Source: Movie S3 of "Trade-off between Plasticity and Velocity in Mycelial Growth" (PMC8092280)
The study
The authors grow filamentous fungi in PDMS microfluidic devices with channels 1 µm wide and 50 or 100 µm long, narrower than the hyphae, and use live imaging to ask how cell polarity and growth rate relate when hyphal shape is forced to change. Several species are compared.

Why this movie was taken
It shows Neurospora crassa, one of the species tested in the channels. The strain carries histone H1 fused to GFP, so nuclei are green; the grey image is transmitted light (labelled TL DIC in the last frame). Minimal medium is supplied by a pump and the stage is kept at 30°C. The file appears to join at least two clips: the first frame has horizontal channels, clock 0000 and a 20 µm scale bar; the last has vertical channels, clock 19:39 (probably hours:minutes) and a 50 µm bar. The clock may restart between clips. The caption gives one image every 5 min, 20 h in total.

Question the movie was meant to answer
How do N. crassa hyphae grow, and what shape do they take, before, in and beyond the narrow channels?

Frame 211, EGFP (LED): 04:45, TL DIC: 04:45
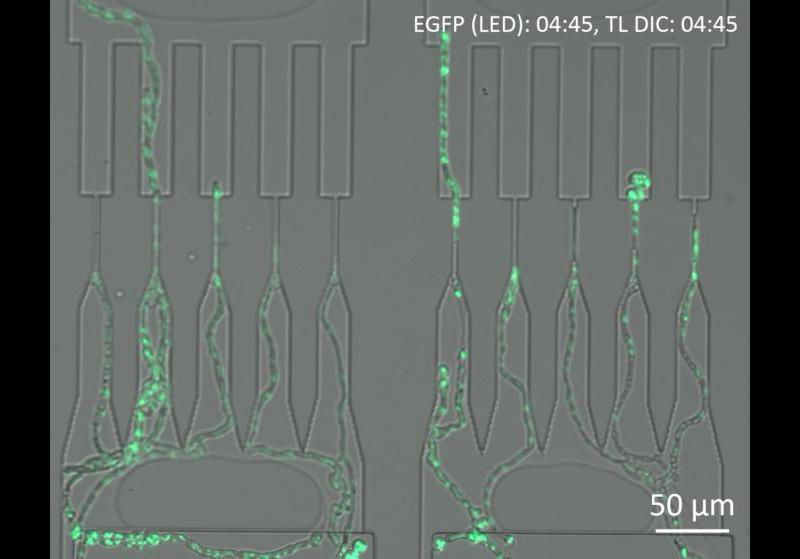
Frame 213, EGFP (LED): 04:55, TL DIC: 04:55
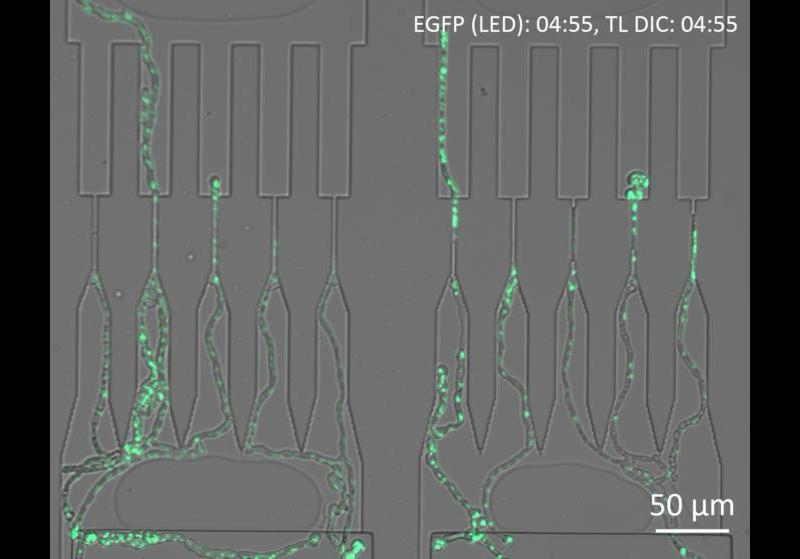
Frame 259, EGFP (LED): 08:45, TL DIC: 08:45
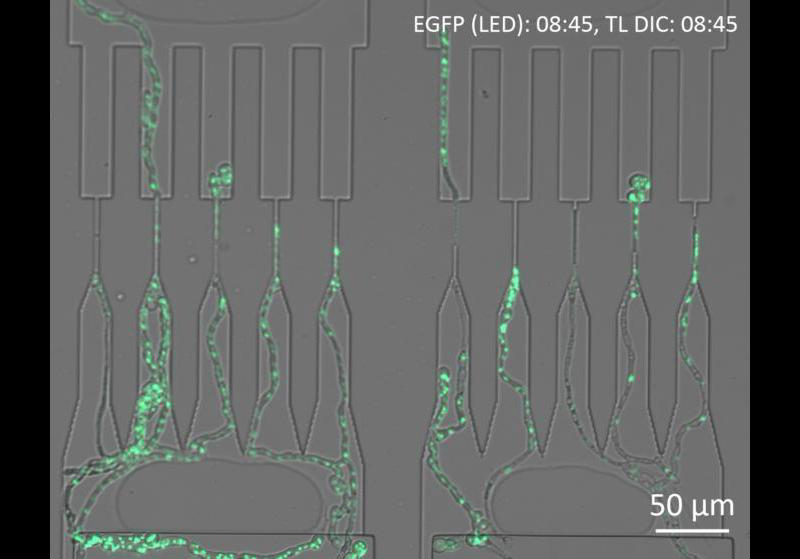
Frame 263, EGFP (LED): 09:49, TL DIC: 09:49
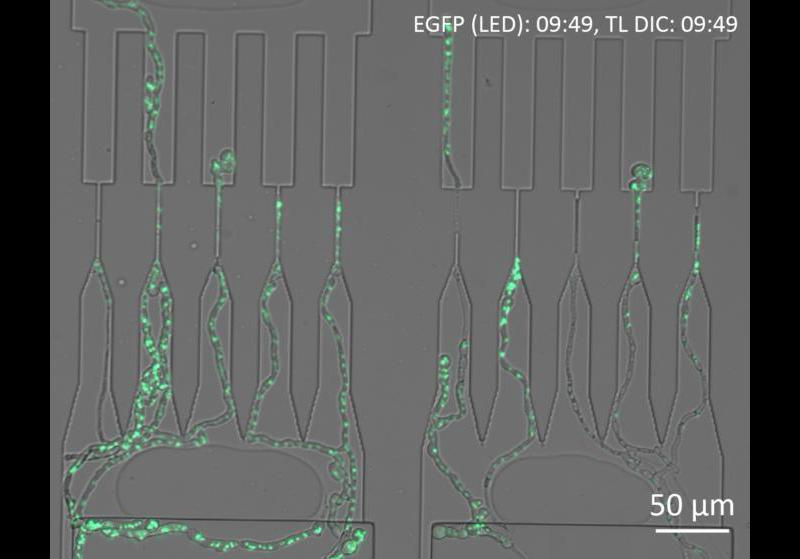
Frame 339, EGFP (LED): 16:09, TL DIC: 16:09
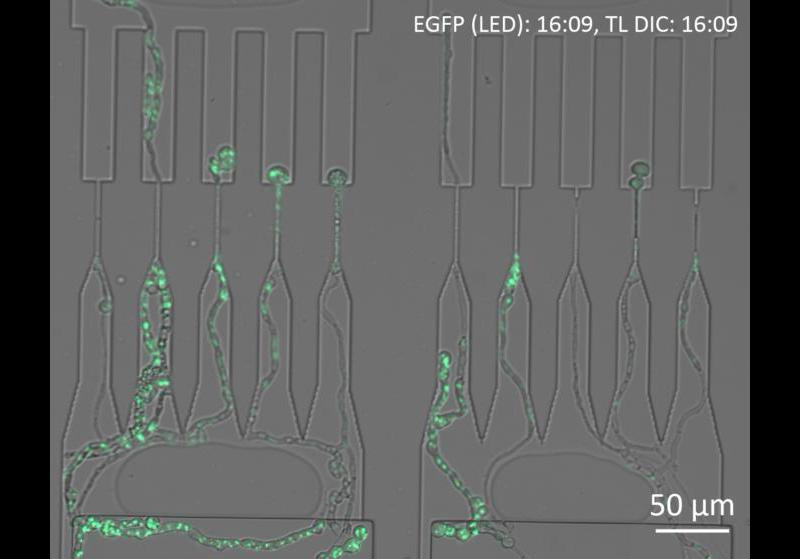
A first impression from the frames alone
Stalled hyphae in two recordings grew during the same unrecorded gap (08:45-09:39). Both recordings jump from 08:45 to 09:39. In the second, the fourth and fifth confined fronts had paused for about three hours. Across the jump they gained about 8 and 24 µm, then emerged by 10:49. In the third, a bulge that had been swelling sent out a branch of about 18 µm across the jump and showed no further gain by 09:49. The first recording shows a related pattern: about 75 µm was added during its long break and the apex barely advanced once imaging resumed. The matching clocks suggest, but do not prove, that the second and third recordings were one multi-position session. A pause in blue excitation, fresh medium, a pressure change or refocusing could have released growth. Blue light is a known physiological signal in Neurospora. If so, some stalls blamed on squeezing come from imaging or supply. Against a simple light effect, some tips grew well under imaging (third recording, 02:15-04:45 and after 18:59).

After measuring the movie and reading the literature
Stalled fungal tips advanced during a recording gap
Two of ten followed fungal tips, plus one side branch, grew during a 54-minute gap in filming; stalled tips also restarted while being filmed, though less often, and with one gap the cause cannot be told.

First, what cannot be run. The claim that a pause freed stalled tips needs the acquisition and pump log, a second gap, and dark or handling-only controls. None is available, and the four other movies opened have no comparable gap. There is one gap, in what is probably one session.

What is seen: in two recordings the clock leaps from 08:45 to 09:39 and the field shifts by several micrometres, so acquisition was stopped and restarted. Across it, 2 of 10 followed tips gained 7 µm or more and 8 did not; one swollen hypha also put out a branch of about 20 µm. Hypha 5 gained about 17 µm; the reader's 24 is in pixels. The stall before it lasted about two hours, not three, and hypha 5 was still creeping. Recording 1 offers no support: its break is a 10-hour card, and that apex had covered nearly as much ground in two filmed hours.

Is the gap needed for a restart? No. Five of 10 tips restarted from a stall during uninterrupted filming, in six episodes. Hypha 3 of recording 2 left its channel at 04:35 after four still hours, as its neighbour entered the next channel. In recording 3, hypha 9 branched from its bulge and neighbour hypha 10 resumed in its channel, both shortly after 02:00. Paired restarts and bulge branching thus happen without a gap.

Were restarts commoner in the gap? Yes, in this small count. Of tips still for the previous hour, 2 of 9 restarted in the gap, against 23 of 547 imaged tip-windows; per stalled hour the excess is about two to four fold depending on the stall threshold, and two tips went together in only 2 to 7 of 83 imaged windows. The two tips are neighbours, and the gap was picked because of them, so this is suggestive and no more. It runs against my reading and I have lowered it accordingly.

My best account remains stop-and-go growth seen through a missing hour (62%). Handling or a medium pulse is the main rival (27%): the sample did move, though whole-field nuclear patterns changed no more than usual. Blue light is weaker (8%): tips grow and restart under imaging, hypha 4 went faster once imaging resumed, and Fig 2E shows 245 µm/h in a channel in a GFP movie. That does not exclude a partial effect.

The paper reports the stalls, not the gap, and I saw no light control. The nearest light paper opened concerns yeast growth. The safe residue is a caution: this movie is not evenly spaced, and rates taken by frame count across the gap would be more than fivefold wrong.

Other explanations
1. Handling, refocus, pump or medium pulse at the restart: about 27%. For: real position jump in both recordings and the excess of restarts in the gap. Against: 8 of 10 tips did nothing; whole-field nuclear pattern changed no more than over imaged 50-min lags (0.857 vs median 0.882; 0.889 vs 0.901). Needs the acquisition and pump log and a handling-only control; neither can be run here.
2. Pause in blue excitation: about 8%. For: timing and the same excess. Against: 6 stall-to-growth episodes under imaging; hypha 4 advanced faster after imaging resumed; recording 1 apex about 33 µm/h; Fig 2E shows 245 µm/h in the channel in a GFP movie. These show light does not block growth or restart, not that it has no effect. Needs scheduled dark pauses; cannot be run. Whether the LED was off is unknown.
3. Nuclei moving without tip growth: about 3%. DIC shows the branch and the later emergence, but fronts of hyphae 4 and 5 are nuclear and may lag the apex.

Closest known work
PMC8092280 (source, opened): same stalls, swelling and resumed branching; no gap, restart-rate or light analysis. PMC8262946 (commentary, passages read): such hyphae stop in the channel or swell and rarely resume normal growth; explains by vesicle supply, soft wall and turgor. PMC7718758 (passages read): excitation light slows yeast growth by cumulative dose above a threshold; same concern, different organism, no release of stalled tips. PMC6613077 (passages read): N. crassa tips at PDMS obstacles reorganize and continue; minutes, not hours, and not 1 µm channels. Left as new: only a single-gap, unreplicated excess of restarts. Searches showed no title or opening reporting release of stalled hyphae by a dark or imaging pause.

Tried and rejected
Full-frame registration was fixed by borders; replaced by windowed high-pass registration. A first tracker filled missing fronts with the channel base; replaced. My first null counted all tips, stalled or growing; replaced by a stall-conditioned test, which came out partly against me, so I lowered my confidence and changed 'not supported' to 'cannot tell'. Tracked hypha 5 gap value is 21 µm because of median over frames; frame-by-frame gives 17. Recording 3 hypha 8 was not used as an example: its nuclear front comes and goes without clear DIC growth. Automatic episode times mark window starts and can precede visible growth by up to an hour.

